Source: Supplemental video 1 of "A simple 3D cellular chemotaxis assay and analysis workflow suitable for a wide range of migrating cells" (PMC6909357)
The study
The authors describe a home-made chamber in which cells embedded in a collagen gel meet chemoattractant-free or chemoattractant-containing medium at one edge of the gel, and a semi-automated way to track many cells from the time-lapse videos.

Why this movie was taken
It is an example recording of mature dendritic cells, derived from wild-type mouse bone marrow, in 3D collagen. Left: without CCL19; right: with the chemokine CCL19 (650 ng/ml). Top row: phase contrast, unlabelled cells. Bottom row, labelled "Cell tracks overlay": automated TrackMate tracks over background-subtracted images; colours tell tracks apart and are not a fluorescent marker. Small magenta circles are probably the detected spots. The white wedge at right presumably marks the CCL19 gradient, but the caption does not explain it. The recommended imaging area is near the gel-medium boundary. 4x objective with 1.5x zoom; caption: one picture every 4 min for 5 h. The printed clock runs from 2 to 292 min. Scale bar 200 µm.

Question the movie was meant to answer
How do dendritic cells move through the gel with and without CCL19, in speed, path shape and direction?

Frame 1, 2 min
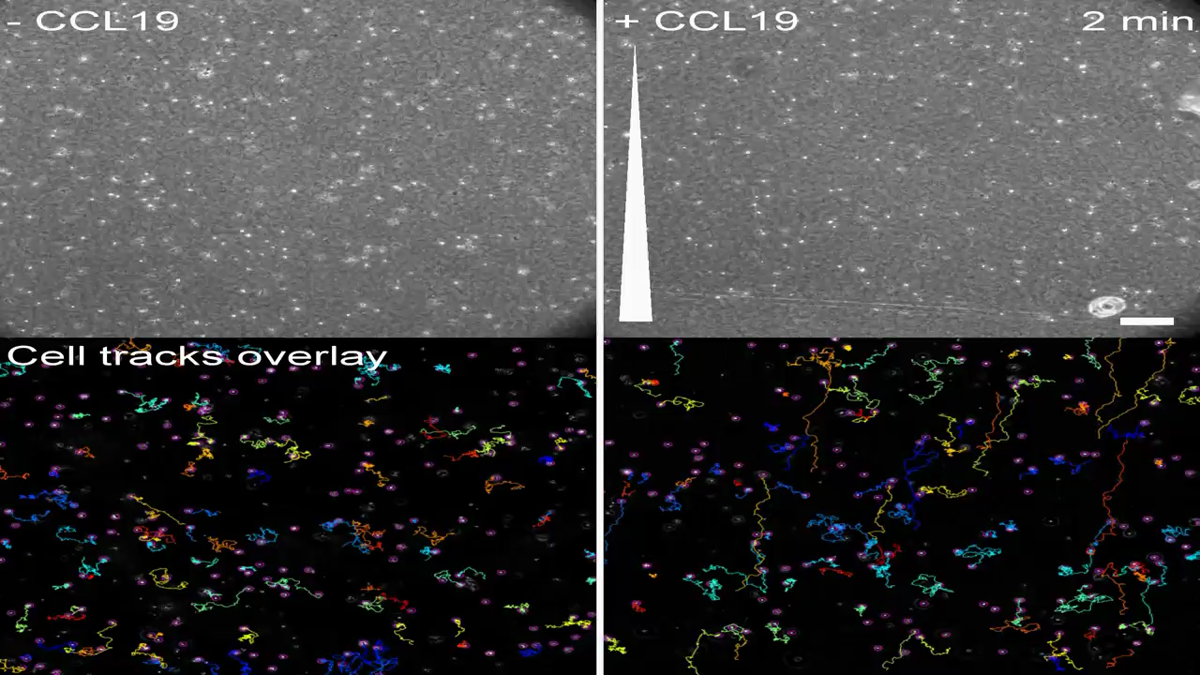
Mature dendritic cells sit scattered through both collagen gels as small phase-bright bodies, too small at this magnification to show their protrusions. From other work, maturation raises CCR7, the receptor for CCL19, which in the body helps guide these cells into lymphatics and lymph nodes. In 3D collagen they crawl in an amoeboid way, largely without integrins: actin polymerisation pushes the front through the pores, and myosin II contraction helps squeeze the nucleus and rear through. CCR7 signalling through Gi can bias where the front forms. The experiment therefore asks whether CCL19 changes speed, persistence or direction, compared with motility the cells generate on their own.

At 2 min the cells are dispersed in both gels, with no obvious accumulation at the presumed CCL19 source, the wedge's broad end. The overlay already draws long paths, which cells could not have covered in 2 min, so it probably shows tracks from the whole recording. Read that way, cells without CCL19 mostly leave compact, tangled paths, while some cells with CCL19 leave long, fairly straight ones along the wedge axis. Others there stay coiled, so the response looks uneven. Static tracks give no direction of travel; attraction toward CCL19 must be tested in later frames.

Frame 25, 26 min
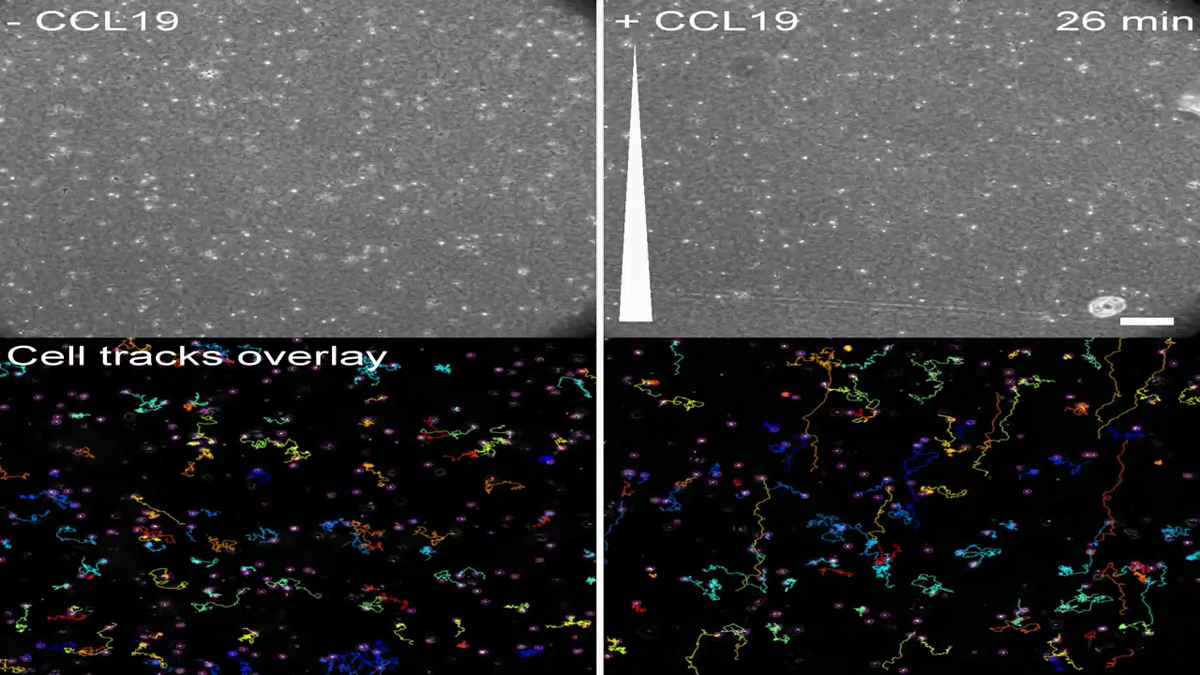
The dendritic cells with CCL19 already begin to edge toward the wedge's broad end, although by too little to see by eye. Across some 140 cells I could follow, the average gain over these 24 min is about 10 µm, roughly one cell body, allowing for the frame's sideways stretch. Without CCL19 it is about 2 µm. Fourteen cells with CCL19 gain more than 40 µm that way, against one without it; the rest make short local moves. The drawn paths do not grow while the cells move, which supports the earlier reading that they summarise the whole recording.

A shared direction this early fits CCR7 signalling biasing where new fronts form, in a minority at first. A crawling cell probably pauses and turns often as it tests pores, so a bias must add up over many steps before it exceeds this meandering. The gradient is probably still forming: labelled CCL19 in another collagen chamber needed about two to three hours to reach a stable profile (PMC9234131). The movie does not show the chemokine itself.

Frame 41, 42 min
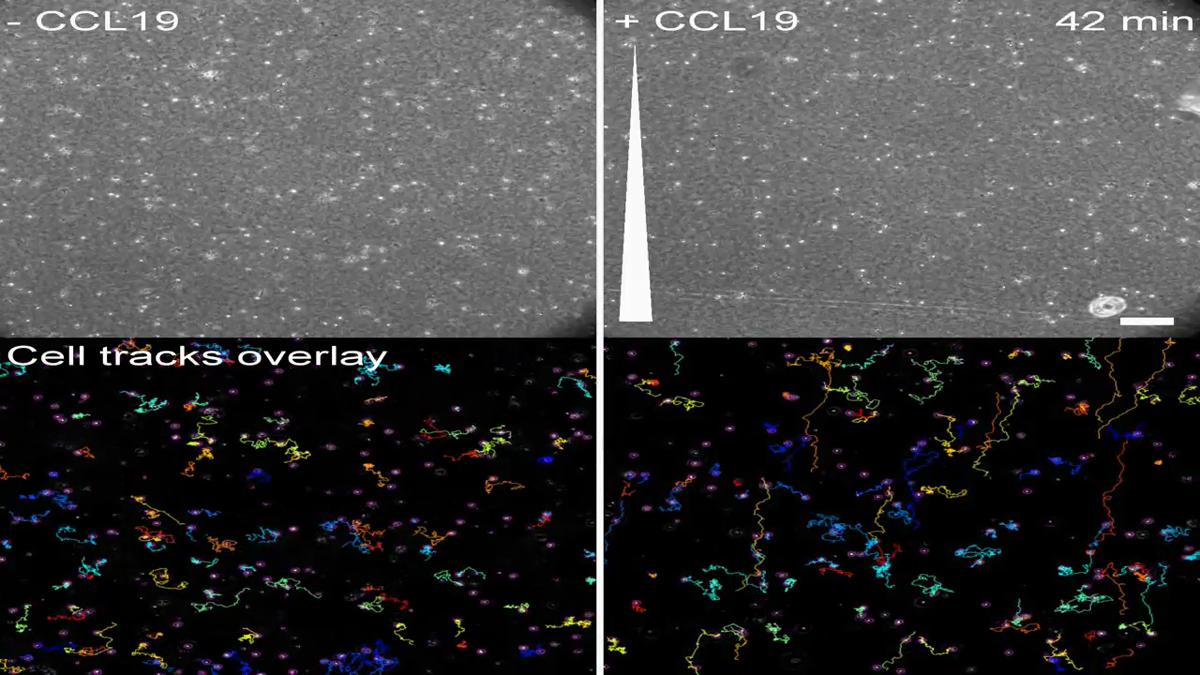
The dendritic cells with CCL19 keep gaining ground toward the wedge's broad end, and the bias strengthens. Over these 16 min the cells I could follow advance about 11 µm on average, near 0.7 µm/min against 0.4 µm/min before; without CCL19 they advance only 1–2 µm. Of the CCL19 cells that move more than 20 µm, 57 of 68 go that way. The spread of the population still looks unchanged, because steps this small do little to a dispersed field.

Over the first 40 min, cells in the two thirds of the view nearer the broad end advance about twice as fast as those nearest the narrow end. That would fit CCL19 reaching cells progressively from the broad end, but the difference is modest and the chemokine is not seen.

The response is uneven. A few cells already gain 70–80 µm, roughly 5 µm/min, while many stay local. Guided cells probably alternate between advancing and stalling at tight pores, and differences in maturation or CCR7 level could contribute; neither is visible here.

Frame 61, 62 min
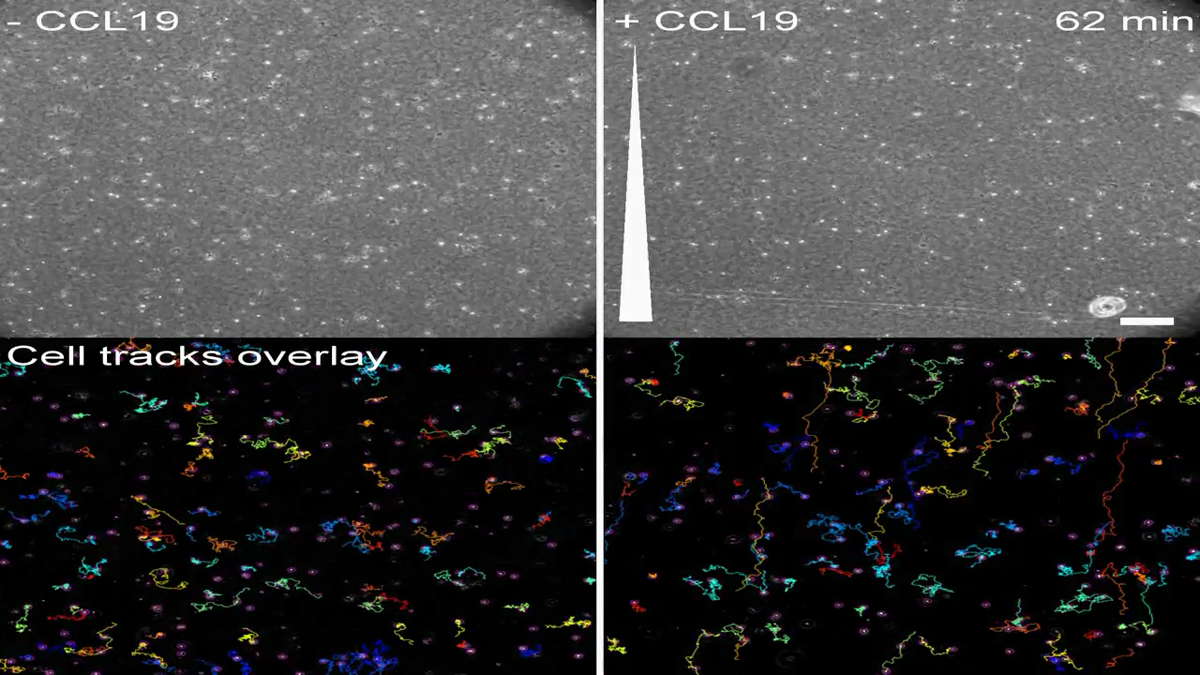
The dendritic cells with CCL19 advance as a population toward the wedge's broad end, while many of them still crawl locally. The cells I could follow gain about 14 µm on average in these 20 min, and 21 of them gain more than 40 µm, against about 4 µm and three cells without CCL19. Some now make clear runs: one travels roughly 80 µm down one of the long paths, and others cover about 100 µm, near 5 µm/min. CCR7 signalling is probably letting these cells keep one front long enough to run.

Without CCL19 the spots stay mostly within the same neighbourhoods. Such cells are probably still forming protrusions but turning too often to gain distance, so little net displacement need not mean a stopped motor.

In both gels many detected cells lie away from any drawn path, probably because only some tracks are shown. With CCL19 several of the running cells are among them, so the long paths understate how many cells respond.

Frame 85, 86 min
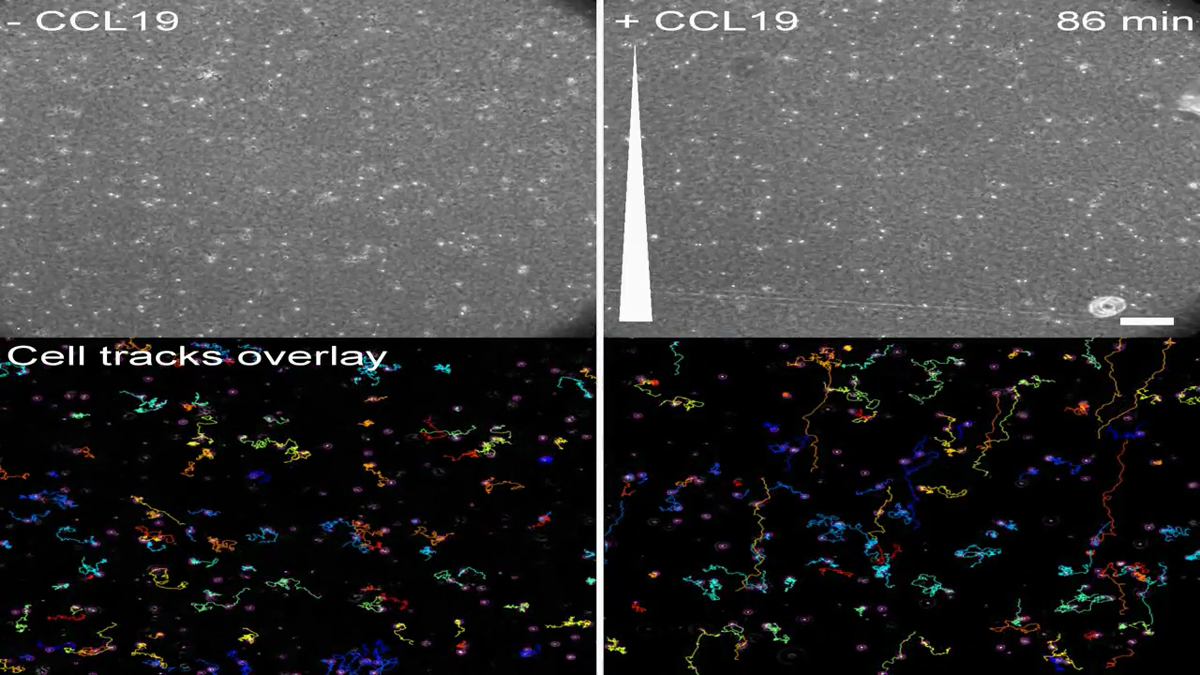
The dendritic cells with CCL19 now move toward the wedge's broad end at about 0.8 µm/min on average, gaining some 19 µm over these 24 min against about 3 µm without CCL19. The mean hides two behaviours. Several cells run steadily, four of them covering 105–130 µm at roughly 5 µm/min, while many others keep nearly the same neighbours. Almost no cell makes an equal run away from the broad end, so the bias lies in direction and not only in extra movement.

This is what guided amoeboid crawling would produce if CCR7 signalling stabilises an up-gradient front in some cells at a time. Other work found that a steady CCL19 gradient stabilises the leading edge of dendritic cells (PMC9395945); the front itself is too small to see here.

The even spread of cells is a weak test of attraction, because cells entering from gel outside the view could replace those that leave. Displacements of individual cells are the better evidence, and they show a clear bias with CCL19.

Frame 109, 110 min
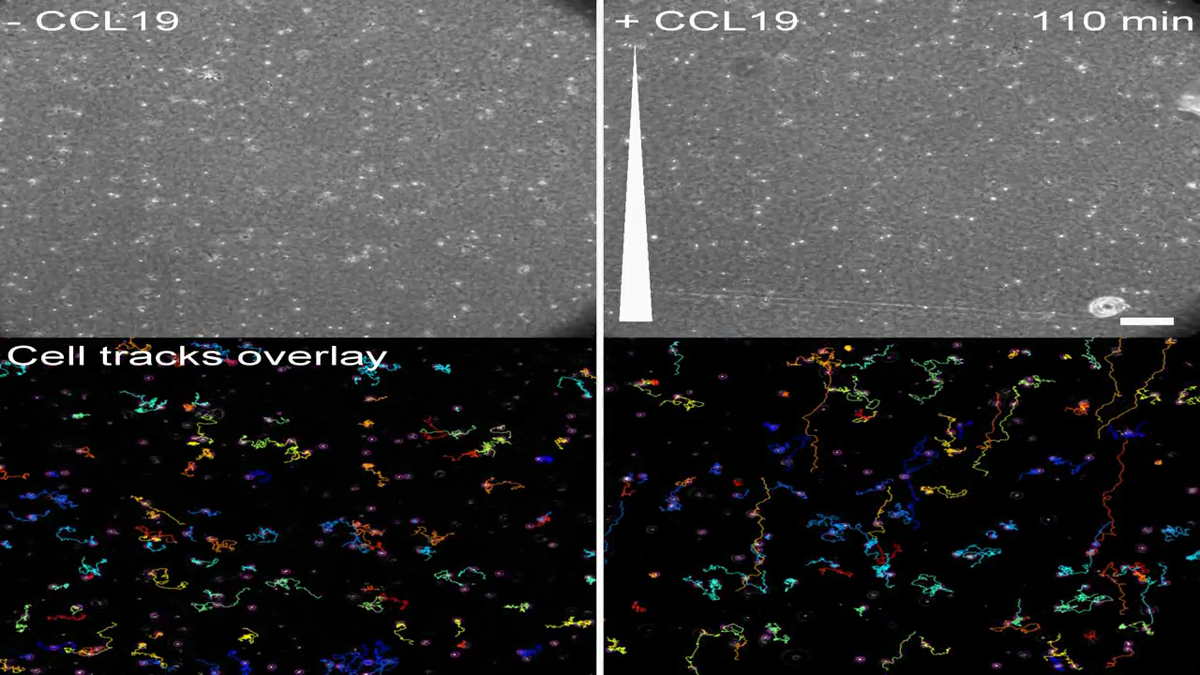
The dendritic cells with CCL19 are advancing faster than at any earlier time, about 1 µm/min on average toward the wedge's broad end. They gain some 24 µm over these 24 min, against about 1 µm without CCL19. Of the CCL19 cells that move more than 20 µm, 67 of 91 go that way, whereas without it the movers split evenly, 34 of 67. The strengthening over the first 110 min fits a gradient that is still building, although slow recruitment of cells into running would look the same.

The middle of the longest, straightest CCL19 path still carries no detected spot. From about 96 min, however, a cell nearer the wedge's narrow end heads toward that path's start, covering roughly 70 µm. By 110 min it is squeezing past another dendritic cell there. It looks like a candidate for the path's owner, though it is faint as the two overlap.

That would mean the path records a run that began late and fast, so averaging such paths over the whole recording underestimates how quickly a guided cell moves.

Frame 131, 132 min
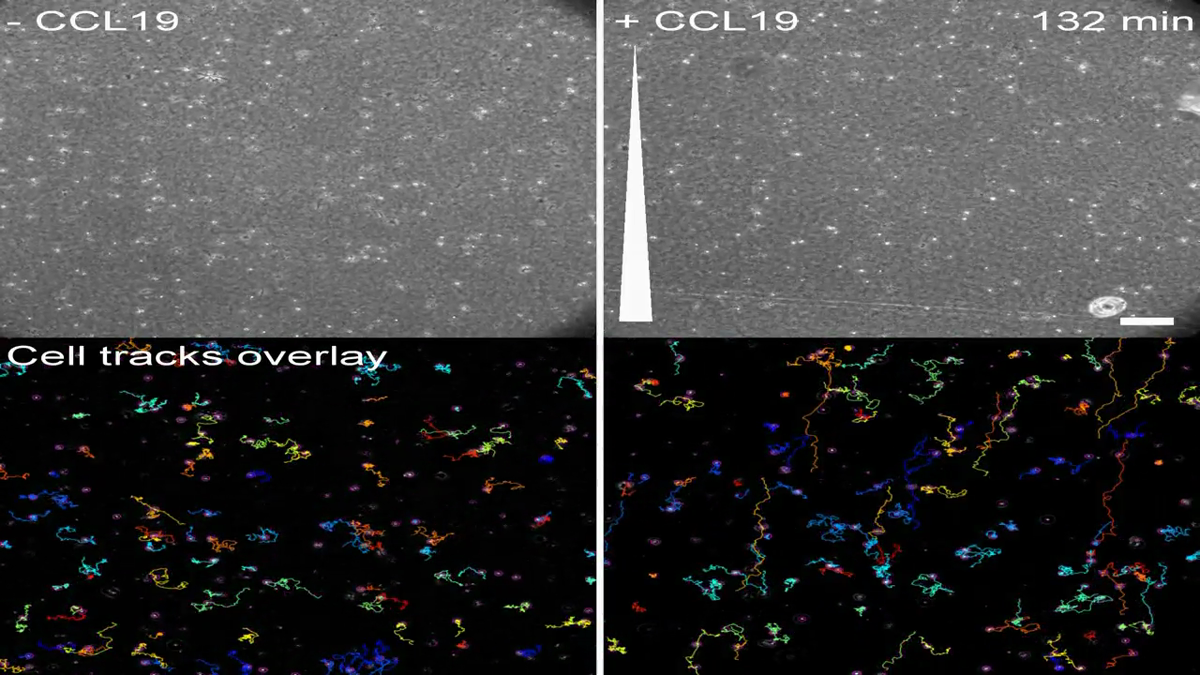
The dendritic cells with CCL19 keep moving toward the wedge's broad end, and one now sets off down the longest, straightest path. It separates from the neighbour it was passing at about 114 min, then advances some 100 µm by 132 min, roughly 6 µm/min, without turning back. The cell is probably holding one actin-rich front, with myosin II bringing the nucleus and rear along.

It is not alone: 61 of the 73 CCL19 cells that move more than 20 µm go that way, and the average gain is about 18 µm in 22 min. Without CCL19 the average is near zero and the movers go both ways.

A protein of CCL19's size, at a typical diffusion coefficient near 100 µm²/s, would spread roughly a millimetre through open collagen in two hours, about half the height of this field. CCL19 has probably reached many of these cells, though its slope is unknown. Cells that stay local could differ in CCR7 level or maturation, or be held by tight pores. These are guesses; the movie shows neither chemokine nor receptor.

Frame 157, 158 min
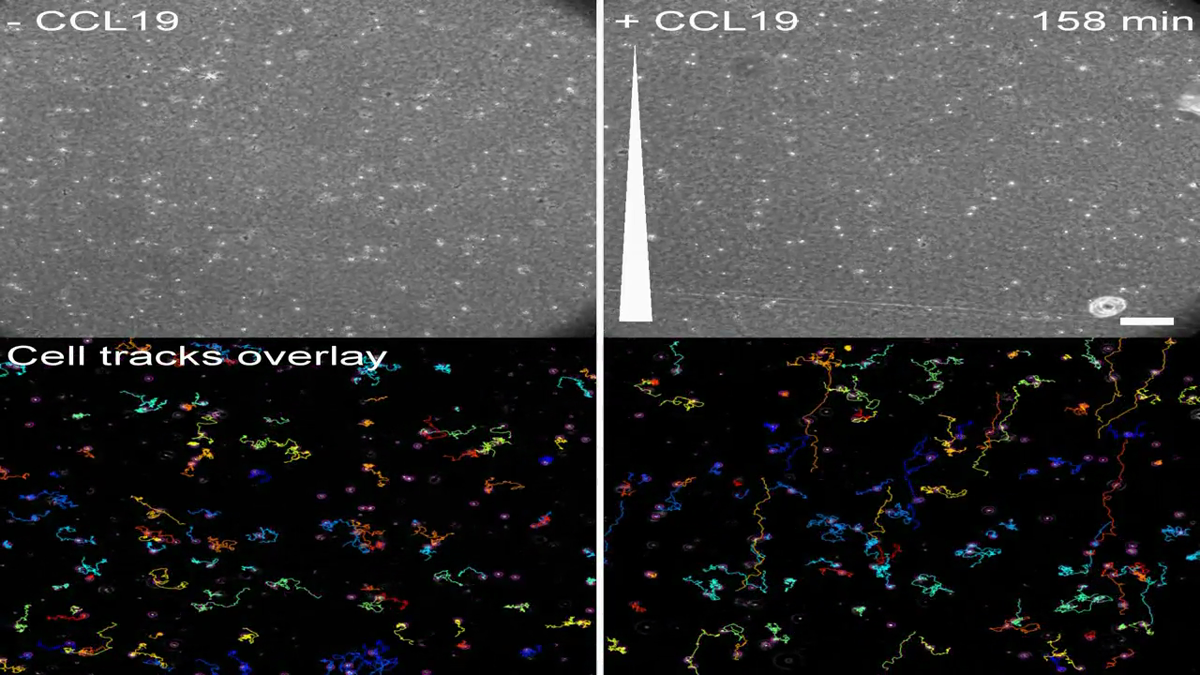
The dendritic cell on the longest CCL19 path continues its run toward the wedge's broad end and speeds up slightly. It covers about 200 µm in these 26 min, between 7 and 8 µm/min, with no visible pause, and reaches the formerly empty middle stretch. Such even progress suggests that one front persists and that the pores ahead let the nucleus through.

A second cell runs the same way at about 6 µm/min down another long path in the same gel, and 26 of the roughly 100 cells I could follow gain more than 40 µm. The average gain is 23 µm with CCL19 and about 4 µm without it. With many cells sharing one heading, a chance run no longer explains the direction.

CCR7 guidance fits best if the broad end marks more CCL19. Aligned collagen could set the axis, but fibres alone would let cells run both ways along it, and runs toward the narrow end are rare. Many other cells still shift only locally, so the response remains uneven.

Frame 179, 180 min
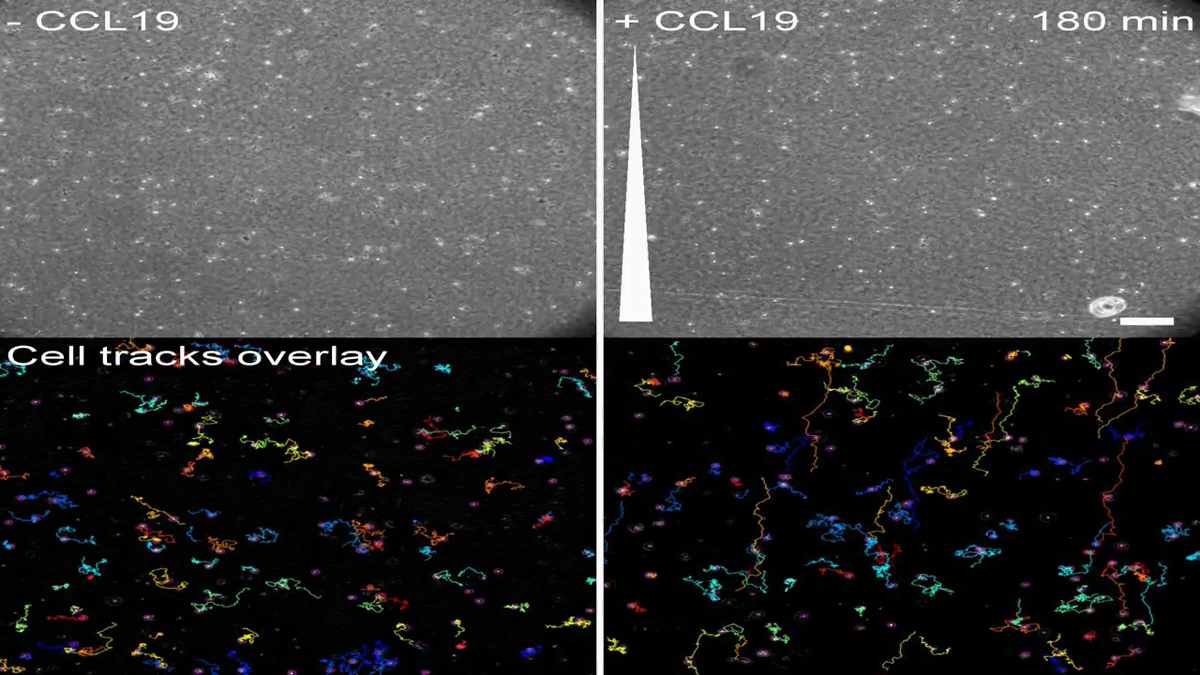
The running dendritic cell in the CCL19 gel keeps its heading toward the wedge's broad end but slows to a pause. It gains about 80 µm in these 22 min, most of it by roughly 168 min, and then lingers beside a small loop in its path. The average falls to 3–4 µm/min from 7–8 µm/min.

Slowing without reversing suggests that the cell has kept its polarity while progress is hindered, probably as the nucleus works at a tight pore or the front reorganises. The loop beside it would fit a brief local search for another way through.

The pause is this cell's own, because the population does not slow with it. CCL19 cells I could follow gain about 20 µm on average, against 2 µm without CCL19, and 27 gain more than 40 µm. The second runner advances another 110 µm or so. A local obstacle therefore explains the pause better than a loss of CCL19 across the gel.

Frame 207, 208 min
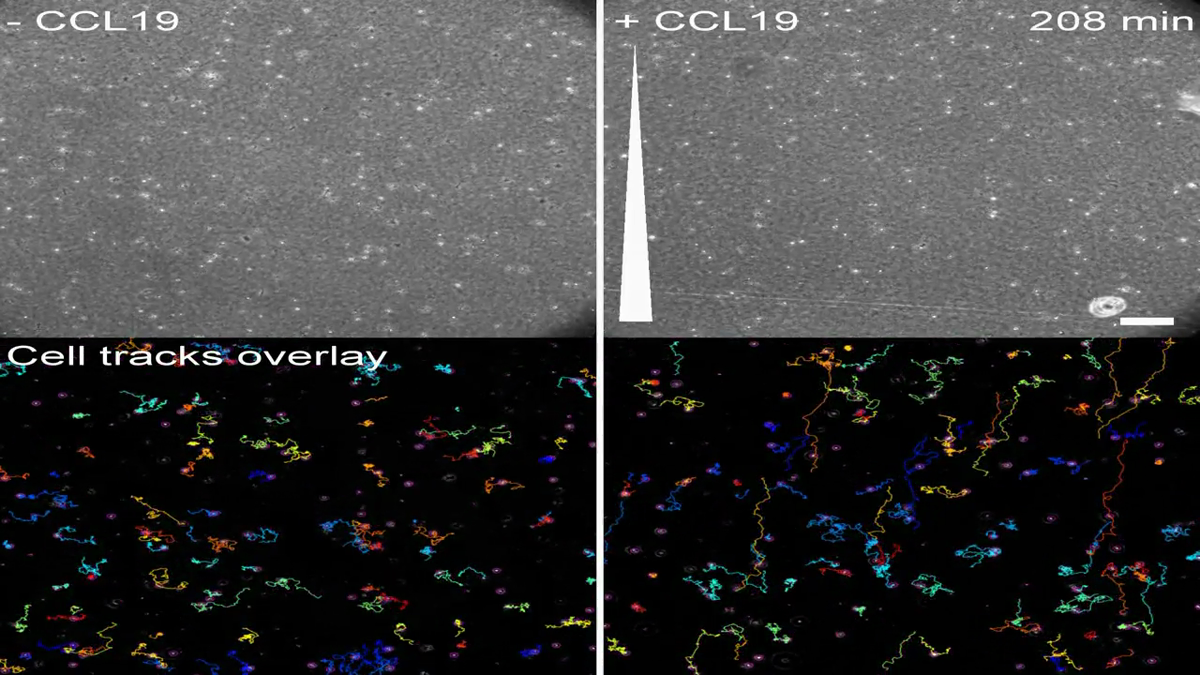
The running dendritic cell in the CCL19 gel resumes its advance in the same direction. After lingering until about 184 min, it moves steadily and gains roughly 125 µm over these 28 min, 4–5 µm/min. It has recovered its heading after a pause of some 15 min, so it probably kept its polarity or could still read the CCL19 slope. That favours a temporary obstacle, such as a tight pore, over a desensitised CCR7.

More cells join late. One that had lingered near one place since the start appears to break away, covering about 150 µm toward the broad end at some 5 µm/min, and another leaves its neighbourhood and gains over 100 µm. Such switches from local search to running suggest that cells which stay local are not all unable to respond.

Across the CCL19 gel the average gain is about 20 µm; without CCL19 it is slightly the other way. Of the cells that move more than 20 µm, 54 of 74 with CCL19 head for the broad end, against 23 of 59 without.

